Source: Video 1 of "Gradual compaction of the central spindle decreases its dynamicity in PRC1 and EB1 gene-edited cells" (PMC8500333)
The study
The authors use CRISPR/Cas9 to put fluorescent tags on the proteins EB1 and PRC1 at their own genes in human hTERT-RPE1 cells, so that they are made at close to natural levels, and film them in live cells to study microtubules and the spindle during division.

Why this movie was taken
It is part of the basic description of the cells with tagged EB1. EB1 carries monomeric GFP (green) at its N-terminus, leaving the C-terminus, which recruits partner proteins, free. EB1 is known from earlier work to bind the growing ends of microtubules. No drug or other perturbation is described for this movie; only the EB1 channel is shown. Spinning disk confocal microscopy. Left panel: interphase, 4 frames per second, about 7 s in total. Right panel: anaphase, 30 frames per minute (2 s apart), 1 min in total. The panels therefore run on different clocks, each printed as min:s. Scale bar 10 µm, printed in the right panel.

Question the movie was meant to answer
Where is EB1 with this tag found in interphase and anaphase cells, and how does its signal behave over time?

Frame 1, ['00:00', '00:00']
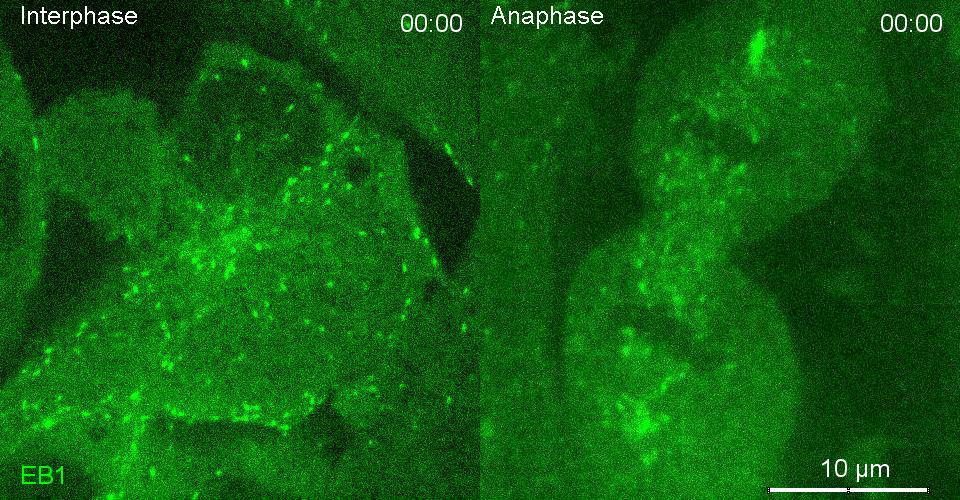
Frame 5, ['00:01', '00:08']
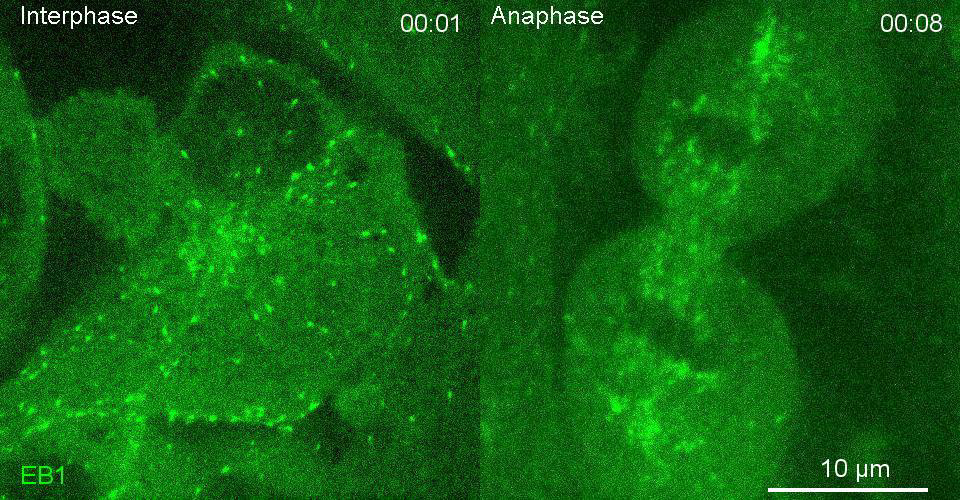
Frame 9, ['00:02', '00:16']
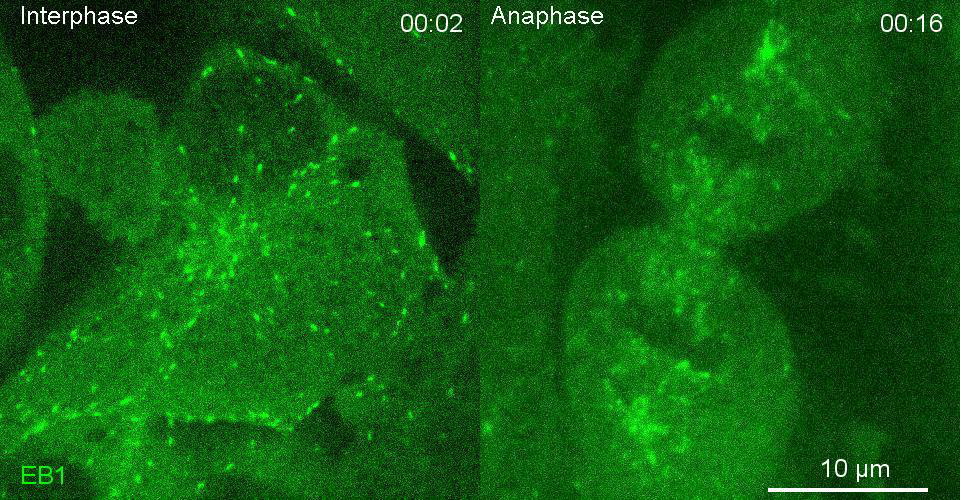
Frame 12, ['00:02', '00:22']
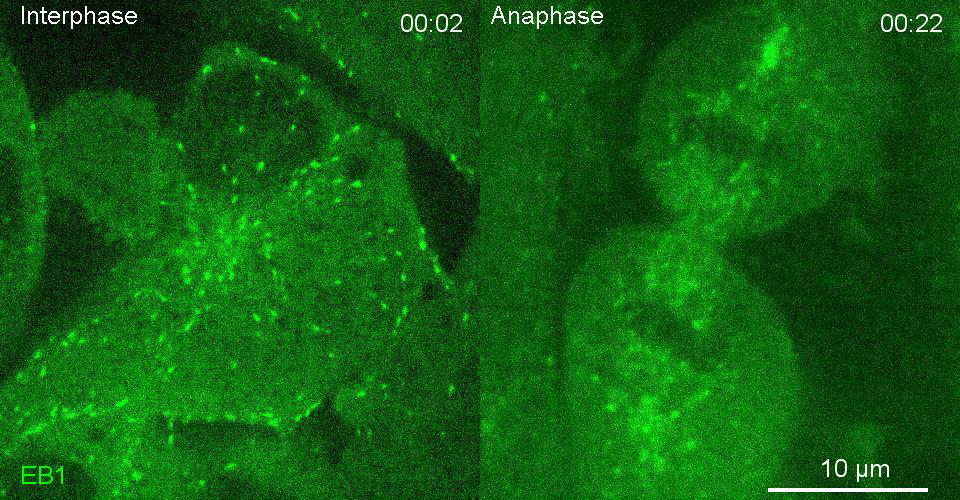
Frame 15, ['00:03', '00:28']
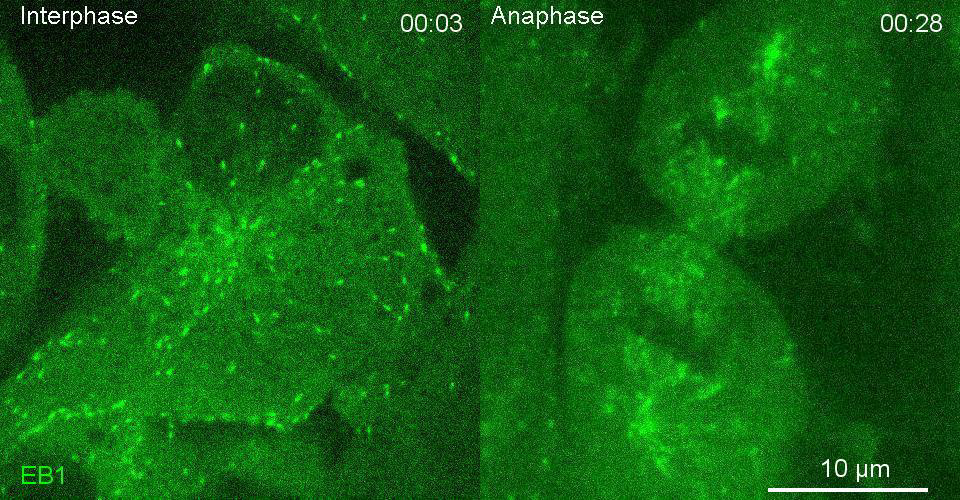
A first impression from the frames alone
An EB1 spot keeps returning to nearly the same place at a notch in the presumed chromosome mass for the whole minute. Seen: a spot or short streak sits at nearly the same place on the band in many frames (e.g. 1-6, 8-9, 16, 20, 23-29, 31) and is weak or absent in some others. In frames 4-5 and 15 a streak from the pole side leads into it. EB1-poor area lies on both sides, so the spot seems to occupy a notch or gap rather than the outer edge. The notes record persistence here for only about six seconds. Established: EB1 exchanges quickly and a freely growing tip moves on within seconds; microtubules crossing telophase chromatin must be cleared for the nuclear envelope to seal. Inference: successive ends follow one route, perhaps a bundle passing through a channel in the chromatin, or a kinetochore fibre or chromosome arm holds ends there. Recurrence is fairly clear; identity is a guess.

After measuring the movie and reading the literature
EB1 keeps reappearing in a chromosome-mass notch
In one dividing cell, the growing-microtubule marker EB1 lit up almost the same small pocket at the edge of the presumed chromosome mass in 27 of 31 frames over a minute, but what holds or guides it there could not be tested.

What cannot be shown comes first. Video 1 has no DNA, tubulin, kinetochore or envelope label, so the cause of this spot is untested. A lag test for ends travelling from the pole into it was negative (p = 0.69), but it found injected comets in at most 9 of 20 trials, so it says nothing either way. An apparent growing end crossing the chromatin mass in Video 3 did not beat a shuffled null (p = 0.30).

When a cell ends mitosis, its chromosomes pack into a mass that microtubules must grow around or through. The first reader saw an EB1 spot return to one place on that mass for a minute. In this one cell it is there: a peak lies within 0.38 µm of one point in 27 of 31 frames, after alignment on a part of the dark band that leaves the spot out. It moves with the band (r = 0.91) and averages 142 grey levels against 83 in the dark areas beside it and 101 in cytoplasm. When all peaks are scattered by 10 px, no site in the band region reaches its 28-frame occupancy (null maximum 19, p = 0.005).

It is not special to this place. The other daughter half has a border site occupied in 26 frames when aligned without that site, also beyond its null. Nor is it a visible channel: EB1 falls almost to band level just beyond it and only three peaks lie in the neck.

Video 3 has DNA. In 1 of 4 half-cells an EB1 strip runs between two dark lobes of Hoechst-positive mass, in all 100 frames. The other three show none. DNA dips only slightly there (131 against 135-138). EB1 can thus occupy such a gap; whether growing ends pass through is only suggested by a slanted trace.

My reading, about 50%, is that the shape of the mass guides successive ends into a dent. Kinetochore-held ends (25%) and a stable bundle whose EB1 never falls to background (20%) remain open. A late-sealing envelope hole is untested.

The source paper shows the Video 3 streak in Fig 1B without comment in the passages read; Figs S1-S4 do not plot it. The nearest work, PMC6286407, already shows microtubules piercing reforming nuclei and their removal. What is left is one real, revisited EB1 site of unknown cause.

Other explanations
(1) K-fibre or kinetochore-held ends at the notch: about 25%. Fits a fixed site on the polar face and EB1's known link to kinetochores; untested, no marker. (2) EB1 along or beside a stable bundle in the groove: about 20%. Fits signal that never falls to flank level and the polar-side streak; against, a compact spot that fluctuates by about 50%. (3) Optical: cytoplasm in a dent plus chance comets: about 5%. Against: 142 vs cytoplasm 101, and clustering beyond local density (p = 0.005). Drift, hot pixel or repeated frames: excluded (r = 0.91 with band). A late-sealing envelope hole is an add-on, untested.

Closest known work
Nearest, opened: PMC6286407. In HCT116 cells, microtubules crossing the reforming nuclear envelope mark gaps handled by ESCRT-III/spastin, and microtubule-filled tunnels pierce 6% of control nuclei, about 17% after CC2D1B loss. Same: microtubules through the chromatin mass. Differs: tubulin and stable bundles, not EB1 or time-resolved ends. Left as new: only that an EB1 site at the border is revisited over a minute, in one cell. PMC7289584 (review, opened): telophase bundles impinge on chromosome masses. Not opened: PMC8324300, PMC5069351, PMC12607486 (ESCRT); PMC9926122, PMC4894954 (EB1-Ska at kinetochores). PMC8500333 (source, opened).

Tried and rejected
Pole-to-spot traffic: apparent r = 0.48 at +2 s vanished on differencing and permutation (p = 0.69); power only 1-9 of 20. V3 comet speed: constrained tracking locked on the static polar edge; the slant-sum preferred about -1.5 px/s but gave p = 0.30 against shuffling. The brightest-point trace moves 179 to 171 px from 12 to 17 s but sits near 187-190 before and after. Passage through the Video 1 neck: not found. Uniqueness: rejected. Arc-shift null: does not test the notch. V2 DNA contour unusable. A check used a wrong paper id.

